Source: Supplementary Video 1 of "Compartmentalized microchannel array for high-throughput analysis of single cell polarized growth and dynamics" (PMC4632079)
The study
The authors built a PDMS microfluidic chip that traps single conidia (spores) of the filamentous fungus Neurospora crassa at the entrances of 50 parallel narrow channels, so that individual hyphae can be followed by live imaging in a controlled environment. Medium (10% glucose in Vogel's salts) runs past the far end of the channels and reaches the hyphae by diffusion.

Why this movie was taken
It is part of the basic description of single hyphae in the chip. It shows one hypha of strain NMF617 in a growth channel 2.5 mm long, 10 µm wide and 10 µm high. The strain carries a red nuclear marker (histone H1-RFP), but the frames are grey and look like bright-field, with no fluorescence apparent. Single panel, no printed clock or scale bar. The caption gives 1 s intervals for 5 min; the file has 239 frames, so the exact duration is unsure.

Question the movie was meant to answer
How do the position, shape and contents of a single hypha behave over a few minutes inside the channel?

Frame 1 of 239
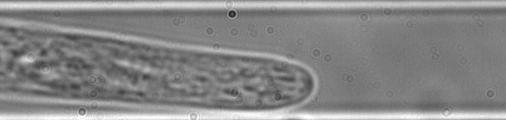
A single *Neurospora crassa* hypha is filmed here, a tube-shaped, multinucleate cell that lengthens only at its tip. In growing hyphae, motors and cytoplasmic flow carry secretory vesicles forward to the Spitzenkörper, a vesicle cluster just behind the apex. The vesicles then fuse at the dome, adding membrane and wall-building enzymes, while turgor stretches the still-soft new wall. Behind the tip the wall stiffens, and septa there have pores that let cytoplasm and organelles stream forward. Confined to a channel, the hypha can be followed to see how its tip advances, whether its shape holds and how its contents move.

At the start the hypha looks intact and polarized. It has a smooth, rounded apex and no visible branch or septum, and it lies along one channel wall with open medium ahead. Taking the channel as 10 µm wide, the hypha is about 5 µm across near the tip and wider behind, so the wall does not squeeze it on both sides. Dense cytoplasm fills it almost to the apex, and many granules are drawn out lengthwise; these are probably mitochondria and other organelles aligned along the growth axis. Refractive contrast does not resolve the nuclei or a Spitzenkörper, and one frame cannot show whether the tip is growing. The small ringed spots also occur outside the cell, so they are not organelles.

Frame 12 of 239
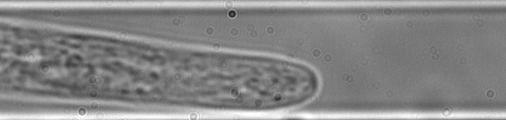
The hypha is growing, which the first frame could not show: its apex creeps forward by about 0.4 µm over 11 frames, while the channel itself shows no lengthwise shift to match. At 1 to 1.25 s per frame, that is roughly 2 µm per minute, slow beside the tens of µm per minute known for mature *Neurospora* leading hyphae. The advance looks gradual, with no clear pause or jump, and the dome stays smooth and rounded. Most of the new surface is therefore added at the apex, as expected if vesicle fusion supplies wall and membrane there while turgor drives expansion; any slower widening of the flanks would be too small to see over so few frames.

Inside, the organelles rearrange faster than the tip moves: the granules just behind the apex change their pattern within a few frames. Further back, a bright patch changes shape and moves forward about 0.4 to 0.5 µm, much like the tip, so its surroundings are not streaming fast but may be advancing slowly to fill the lengthening tube. The local reshuffling is probably a mix of motor transport, this slow advance and small changes in focal depth.

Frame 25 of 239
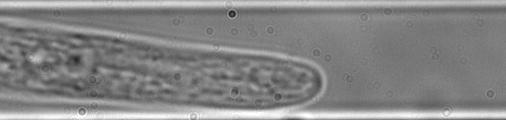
The hypha keeps growing at about the same slow pace: its apex gains roughly 0.4 µm more in 13 frames, or about 1.5 to 2 µm per minute at the assumed timing. The advance is gradual, and the dome keeps its rounded shape and heading, so delivery of wall and membrane is probably balanced against turgor-driven stretching. Granule-rich cytoplasm still fills the tip, so forward supply is keeping up with the added volume.

Further back, the larger bodies behave differently from the fine granules. The bright patch changes outline but moves forward only about 0.2 to 0.3 µm, and a dark body ahead of it becomes rounder and darker while nearly holding its place. Meanwhile the surrounding granules rearrange between sampled frames. This again argues against fast bulk streaming there; slow forward drift plus local motor-driven movement is more likely. The dark body could be a vacuole or nucleus turning or entering focus, but bright-field cannot identify it.

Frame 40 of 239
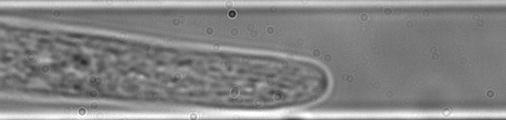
The hypha extends steadily, and its larger contents now move forward about as far as its tip. The apex gains roughly 0.6 to 0.7 µm in 15 frames, or about 2 to 2.8 µm per minute at the assumed timing. That is slightly above the earlier estimates, but too close to measurement error to call an acceleration. The dome stays smooth, so most new surface is still added at the apex, although the flank several µm behind it may be edging outward by a tenth of a µm or less.

Further back, the dark body hardly moves at first, then shifts forward by about 0.6 µm, while the bright patch stretches lengthwise, drifts by a similar distance and fades. The channel shows no matching lengthwise shift, so the contents do move relative to the chip. Their net drift near tip speed suggests that cytoplasm is advancing to fill the lengthening tube, through slow pressure-driven flow, motor transport or both. The dark body becomes two-lobed, probably by deforming or turning through focus; this is not evidence of nuclear division. Fine granules still rearrange faster than this drift.

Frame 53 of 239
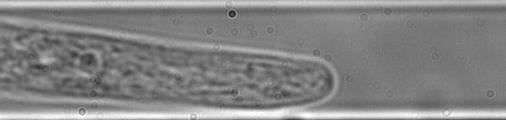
The hypha keeps extending steadily, its apex gaining about 0.5 µm in 13 frames, or roughly 2 to 2.5 µm per minute at the assumed timing. The rate still gives no sign of acceleration, and the rounded dome and granule-filled tip persist, so supply of new surface and cytoplasm still appears to match expansion.

The contents as a whole advance by about 0.4 to 0.6 µm, close to the tip, but not every body keeps step. The dark body moves forward by about 0.6 to 0.7 µm, while the bright patch just behind it gains only about 0.3 µm and brightens again, so its earlier fading was probably a focus change. The shared advance fits cytoplasm filling the lengthening tube. The spread between neighbours suggests that motor pulling, cytoskeletal anchoring or uneven local flow is added on top.

The dark body loses its two-lobed look and shows a rounded outline about 1.5 to 2 µm across. That supports a single organelle turning or changing focus, not dividing; a vacuole or nucleus remains possible.

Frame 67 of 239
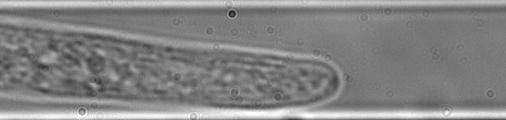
The hypha keeps extending from its apex at much the same pace, gaining about 0.5 to 0.6 µm in 14 frames, or roughly 2 to 2.5 µm per minute at the assumed timing. The dome and heading hold, so the balance between surface delivery and turgor-driven stretching probably does too.

Just behind the tip, long thin strands line up beside the flank farther from the channel wall and stay recognizable through the second half of the interval. They are probably tubular mitochondria or files of organelles aligned along microtubules, although a small focus change could also reveal them. Granules nearer the apex lack this order and keep reshuffling.

Further back, the dark body advances about 0.6 to 0.7 µm, then blurs into its surroundings, while the bright patch broadens but shifts only about 0.3 to 0.4 µm. Both move forward, as do most contents around them, which fits a slow common advance of the cytoplasm with each organelle running somewhat ahead or behind. The blurring probably reflects the body leaving focus, not its breakdown.

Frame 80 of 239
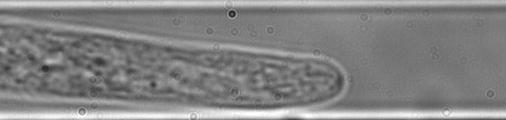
The hypha keeps extending at its established pace, its apex gaining about 0.4 to 0.5 µm in 13 frames, or roughly 1.5 to 2.1 µm per minute at the assumed timing, with a smooth dome. Its contents advance at least as far, typically 0.5 to 0.6 µm from the rear to the subapical region, so cytoplasm is being delivered forward fast enough to fill the new tip.

Within that advance, the organelles follow different paths. A small bright streak beside the large dark body shifts about 0.4 µm forward and slightly farther sideways, so transport there is not purely lengthwise. A small dense granule nearer the apex comes into view midway, then stays nearly still while its surroundings move on. Such a granule is probably tethered, held back by motors or hindered by neighbours.

The large body keeps its rounded outline at first, then gives way to streaks. A smaller, darker spot later appears close by, but could be the same organelle refocused or another arriving. The long strands near the flank also lose their order, so that alignment was temporary, through organelle movement or a focus change.

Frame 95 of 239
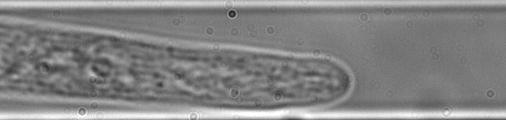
The hypha continues to extend at its tip, gaining about 0.6 to 0.7 µm in 15 frames, or roughly 2.1 to 2.6 µm per minute at the assumed timing. The advance is gradual and the dome stays rounded, so the supply of new surface still probably matches turgor-driven stretching.

The large body near the rear is again visible as a rounded outline almost 2 µm across within a few frames, and then stays almost in place. Its return supports a persistent organelle that had left focus rather than one that broke down; a vacuole or nucleus remains possible. Meanwhile the small dense granule ahead of it, nearly still before, moves forward about 0.5 to 0.7 µm, unevenly. One organelle keeping pace with the tip while another lags suggests that intermittent motor transport, tethering or uneven flow acts on each differently.

The bright patch further back broadens and dims as its centre shifts forward, which could be drift, reorientation or a focus change. Dark material beside it, overlapping a fixed speck that lies outside the cell, pales there and extends ahead of the speck, so it is probably advancing as well.

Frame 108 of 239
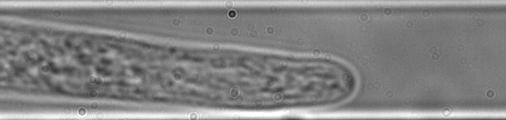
The hypha keeps feeding its advancing tip at the established pace: the apex gains about 0.5 µm in 13 frames, or roughly 1.9 to 2.4 µm per minute at the assumed timing, with the dome and heading unchanged. Growth is fastest there but not strictly confined to it. The tube that lay about 5 to 7 µm behind the apex in the first frame has since widened by about 0.4 µm, so its young wall still yields slowly to turgor.

The contents behind the tip remain out of step with one another. The small dense granule moves forward about 1 µm, twice as far as the tip, with more than half of that within about four frames near the middle. Such a burst fits intermittent motor transport or release from a tether better than steady filling of the tube, though a locally faster stream could also produce it. The large rounded body stays almost in place, then loses its outline among coarse dark granules, probably through another focus change or granules moving across it.

Further back, a ring-like outline about 1.5 µm across gradually becomes clearer. It could be another vacuole or nucleus entering focus, but a fixed speck overlaps it, so its identity and movement are uncertain.

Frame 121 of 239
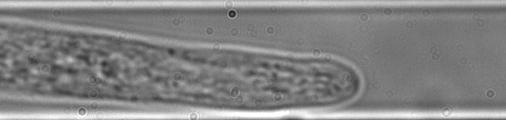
The hypha keeps lengthening at its established pace, its apex gaining about 0.4 to 0.5 µm in 13 frames while the dome stays rounded, so surface supply still seems to match turgor-driven stretching.

Further back, the large body regains its outline: its two dark lobes give way to a compact, rounded form 1.5 to 2 µm across. It moves forward about 0.3 to 0.4 µm, mostly in the first half, with a bright spot at its rear edge keeping company. This supports a persistent organelle turning or refocusing while it is carried or pulled forward. A vacuole or nucleus remains possible. A smaller dark body shows ahead of it and soon fades.

A small dark granule near the flank farther from the channel wall seems to slip rearward by about half a micrometre in the last few frames. If it is a single granule, forward flow alone cannot explain it; rearward motor transport or local backflow could.

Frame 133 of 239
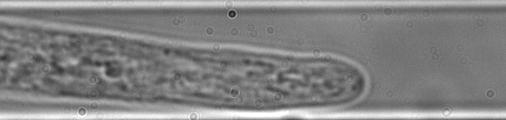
The hypha now shows traffic in both directions while its tip keeps extending. The apex gains about 0.5 µm in 12 frames, or roughly 2 to 2.5 µm per minute at the assumed timing, with an unchanged dome.

The small dark granule near the flank farther from the channel wall stays recognizable throughout, so the rearward slip suspected earlier gains support. It moves back about 0.6 to 0.7 µm over the first half, then recovers roughly 0.3 µm. Reversal within seconds fits opposing microtubule motors (kinesin and dynein, known from other hyphal work) or a loosely tethered organelle; local eddying of the cytoplasm is also possible.

Meanwhile the large body, deeper in the cell, moves forward about 0.3 to 0.4 µm, mostly in the first few frames, then nearly pauses. Neighbours moving oppositely argue against one uniform flow. Its outline sharpens into a round form with a bright rear-lower edge, still either a vacuole or a nucleus. Coarser dark granules also gather behind the apex late on, probably through rearrangement or refocusing.

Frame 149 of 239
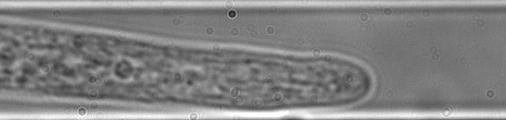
The hypha moves some organelles forward faster than its tip grows. The apex gains about 0.6 to 0.7 µm in 16 frames, or roughly 1.9 to 2.4 µm per minute at the assumed timing, while the large body advances about 0.9 µm. That body covers most of the distance in the first half, nearly pauses, then moves again. Just behind it, a dark rod about 1.8 µm long, perhaps a mitochondrion or a row of granules, holds its place until late. Outpacing a neighbour and the tip itself requires more than filling the lengthening tube, so intermittent motor pulling is likely, although a locally faster stream could contribute.

A small dark granule farther forward travels about 0.8 µm as well, which would fit such a stream, but the granule near the farther flank stays put, so the stream would have to miss the cell edge. The large body ends as a dark rim around a paler centre. That fits a vacuolar compartment somewhat better than a nucleus; ring-shaped prevacuolar compartments 1 to 3 µm across are known from about 25 µm behind *Neurospora* tips (PMC10124863), roughly where this body lies. Focus could also create the rim, so a nucleus remains possible.

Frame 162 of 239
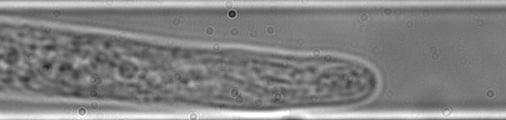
The hypha keeps lengthening, and its contents follow at unequal speeds. The apex gains about 0.6 µm in 13 frames, or roughly 2.2 to 2.8 µm per minute at the assumed timing, within the range seen before. The large rounded body now creeps forward only about 0.4 to 0.5 µm, so its faster run in the last interval was brief. The small granule farther forward, which ran forward with it, now slips back by about 0.4 µm. A reversal beside forward-moving neighbours supports motor transport or a loose tether more than a passing stream, if it is one granule throughout.

Well behind the large body, two dark granules advance about 0.5 to 0.7 µm and drift slightly toward the nearer channel wall, while a lengthwise dark row beside them hardly moves. Local transport, tethering or uneven flow could separate them. An oval dark body about 1.5 µm across emerges farthest back late on, by arrival, refocusing or granules clustering.

Nearer the tip, lengthwise strands become clearer but stop short of a granular zone filling the dome. They are probably mitochondria or organelle files along microtubules, as suspected earlier; the granular zone cannot be identified as a Spitzenkörper.

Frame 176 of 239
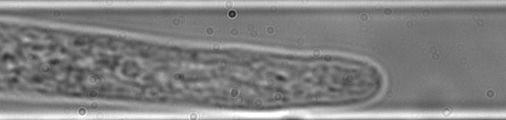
The hypha now advances its rearmost visible contents more coherently, while its tip keeps the established pace. The apex gains about 0.5 to 0.6 µm in 14 frames, or roughly 1.9 to 2.4 µm per minute at the assumed timing.

Farthest back, several dark and bright granules move little at first, then shift forward together by about 0.5 to 0.7 µm, mostly in the second half. One beside the nearer flank may go farther. The channel wall holds still meanwhile, so the movement is real. A shared start fits a brief local pulse of cytoplasmic flow better than independent motors, although cargo moving along the same microtubules could look similar. The large body ahead creeps only 0.2 to 0.3 µm, so any stream bypasses it or it is tethered. It ends as a clear ring with a paler centre, which suits a vacuolar compartment but does not exclude a nucleus.

The oval body last seen emerging there loses its outline within about five frames, so it was probably a transient cluster or an organelle passing through focus. The strands behind the tip also break into shorter pieces, ending their sharp contrast with the dome.

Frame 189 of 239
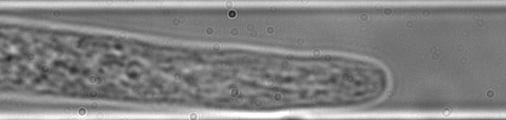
The hypha carries its contents forward at about the tip's own pace, with individual organelles starting and stopping around that average. Its apex gains about 0.5 µm in 13 frames, or roughly 1.8 to 2.3 µm per minute at the assumed timing, with an unchanged dome. Contents from the rear to the subapical region typically advance about 0.4 µm, so the surge near the rear has eased into the usual advance. Farthest back, one dark granule moves forward about 0.6 µm, then stalls around when its neighbour, nearly still at first, advances about 0.4 µm. Such offset starts fit motor pulling or tether release added to the common advance, though uneven flow remains possible.

The large body creeps forward 0.3 to 0.4 µm and slightly toward the nearer wall while its pale centre darkens. That reversal suggests focus or orientation sets its contrast, so its ring alone does not favour a vacuolar compartment over a nucleus.

Behind the tip, lengthwise strands re-form by mid-interval and persist. Their repeated return suggests a lasting longitudinal framework, probably microtubules, that organelles join and leave, although refocusing could contribute. Coarser granules remain mostly behind this zone.

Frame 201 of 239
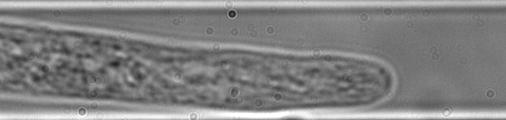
The hypha keeps extending while its contents follow a little more slowly, each at its own pace. Its apex gains about 0.5 µm in 12 frames, or roughly 2 to 2.5 µm per minute at the assumed timing, and the dome stays rounded; the contents typically advance 0.3 to 0.4 µm, least near the rear.

Farthest back, one dark granule seems to advance about 0.7 to 0.8 µm as it lengthens along the growth axis, while a bright body beside it moves only about 0.3 µm. Other dark granules nearby hardly shift. Such differences over a micrometre or two suggest selective motor transport or tethering on top of the slow common advance, though the granule's changing outline makes its path less certain. The bright body fades midway and returns, probably by turning or refocusing.

The large body creeps forward about 0.3 to 0.4 µm, again slightly toward the nearer wall, and its outline ends less distinct. Behind the tip, the lengthwise strands become finer and more broken but keep their orientation, consistent with a lasting longitudinal framework whose organelles rearrange.

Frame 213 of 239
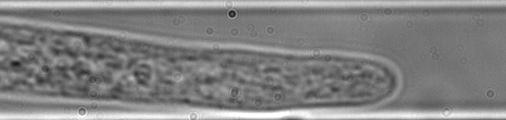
The hypha keeps extending at its established pace, its apex gaining about 0.5 µm in 12 frames while the dome stays rounded. The large body moves forward by a similar distance, but nearly all of it comes in the first half; then it stalls. Matching the tip overall while moving in bursts suggests intermittent pulling or tethering added to the filling of the lengthening tube. Its outline rounds into a clear ring, then its interior darkens again without further travel, so turning or refocusing still explains its contrast best.

Behind it, a rounded bright body near the farther flank creeps about 0.3 µm forward. A small dark granule just ahead seems to slip back by about 0.8 µm within two frames, then stays at the body's front edge. If it is one granule, rearward motor transport is likely. A darker granule nearby holds its place before fading, probably leaving focus. These are exceptions: most contents at the rear and near the tip still move forward almost as fast as the tip, so a slow common advance continues beneath the individual movements.

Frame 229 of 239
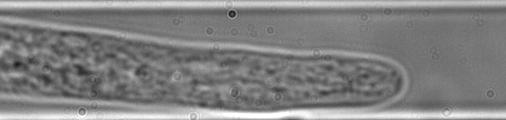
The hypha keeps extending while the forward movement of its contents slows throughout the visible length. The apex gains about 0.6 µm in 16 frames, or roughly 1.8 to 2.3 µm per minute at the assumed timing, and the dome is unchanged. The contents typically advance only about 0.3 µm, half as far as the tip, at the rear, in the middle and behind the apex alike. A shared slowing fits a dip in the slow bulk advance of cytoplasm better than many motors pausing at once, although the tip does not slow with it. Organelles would then lag for a while as fluid cytoplasm, or water taken up near the tip, fills the new volume.

The large body, stalled since the middle of the last interval, shows this most clearly. It shifts by no more than 0.2 to 0.3 µm and its ring closes into a darker, less distinct spot, so tethering may hold it as well. Behind it, the bright body creeps forward, stretches obliquely and fades.

Behind the apex, lengthwise strands sharpen in the second half and reach closer to the dome than before, so the granular zone there is not a fixed compartment. Organelles probably enter it along microtubules, though refocusing could contribute.

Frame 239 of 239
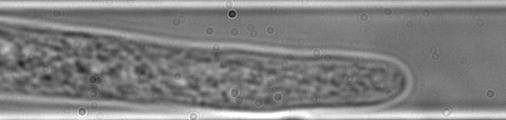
The hypha ends the movie still growing. Its apex gains about 0.4 µm in 10 frames, or roughly 1.8 to 2.4 µm per minute at the assumed timing, with an unchanged dome. The contents at the rear and near the tip pick up again after their shared slowing, while those in between, including the large body, stay slow. The body's pause now outlasts two intervals, so tethering looks likelier.

Farthest back, a dark granule holds nearly still for half the interval, then creeps about 0.3 µm forward with a bright body behind it. A second dark granule barely moves as it rounds up. The strands behind the apex look finer and more granular, through rearrangement or refocusing.

Over the movie, the hypha adds roughly 9 µm without a visible branch or septum, while the tube left several µm behind the original apex widens by about 0.7 µm. Its contents advance on average at about three quarters of the tip's speed, with individual organelles pausing, running ahead or slipping back. That fits balanced surface delivery and turgor at the tip, slow yielding of the young wall behind it, and a common advance of cytoplasm with selective transport added, though bright-field shows neither motors nor nuclei.

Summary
The hypha is a pressurized tube that lengthens at its apex. Vesicle fusion supplies soft wall and membrane, turgor stretches them, and cytoplasm follows; none of these agents is resolved here. Over 4 to 5 min (239 frames, 1 to 1.25 s each) the tip advances about 9.3 µm, or 1.9 to 2.4 µm per minute. It keeps a rounded dome, a tip about 5 µm across and the same heading, with no pause, branch or septum visible. Behind the tip the tube slowly widens. Surface supply and turgor-driven expansion therefore appear balanced.

Inside, the cytoplasm as a whole creeps forward at about three quarters of tip speed, filling the lengthening tube. Organelles scatter around that average. A large round body stays about 25 µm behind the apex, with a faster run at frames 133–149 (about 2.2 to 3.1 min) and a stall from roughly frame 205 (3.4 to 4.3 min). A small granule slips rearward and partly recovers at frames 116–133 (1.9 to 2.8 min). Lengthwise strands form, break and re-form. A slow common advance with motor transport and tethering added fits best.

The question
The movie answers partly. Position is clear: frames 1, 67, 121, 189 and 239 show the apex advancing at a nearly constant pace along the channel. Shape is also clear: the dome and tip width persist, and the hypha keeps tapering from about 7 µm at the rear to 5 µm, growing beside one wall without filling the channel. The taper travels with the tip as the tube behind it widens.

Contents are answered in outline. Granules fill the tip throughout and rearrange within seconds, while net movement is forward everywhere (frames 1–239). Focus changes obscure single paths, and bright-field identifies neither nuclei nor a Spitzenkörper. In the companion recording of labelled nuclei in an apical compartment, almost all nuclei also move forward slowly. Absolute speeds depend on uncertain timing and the channel-width scale.

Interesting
First, the subapical tube widens: the segment 5 to 7 µm behind the apex in frame 1 grows from about 5.5 to 6.2 µm across by frame 239, whereas about 20 µm behind it the change is only 0.2 µm or less. The channel walls keep their spacing and the tip keeps its width, so focus drift is unlikely. Young wall probably still yields to turgor there, though rolling or a change in depth could contribute. Confidence is moderate; track wall-bound beads on both flanks.

Second, the contents advance together yet vary. The common drift drops to about half of tip speed at frames 213–229, from rear to tip, while growth continues; single granules reverse or run ahead (frames 99–103, 116–128). Bulk flow plus motors and tethers is likely, with moderate confidence. The large ringed body could be a nucleus or a prevacuolar compartment; the latter are ring-shaped, start about 25 µm behind *Neurospora* tips and keep their distance from the tip (PMC10124863). Image labelled nuclei and vacuolar membranes with inert tracers, then disrupt microtubules or motors.

Third, growth is steady but far below the more than 1 µm per second reported for *Neurospora* hyphae (PMC2694278). The hypha may be young, limited by nutrients or oxygen, or slowed by confinement, which cuts growth up to tenfold in channels near hyphal width (PMC6613077). The slowness is fairly certain, its cause is not. Follow the same hypha for hours, compare ages, and vary medium, aeration and channel width.

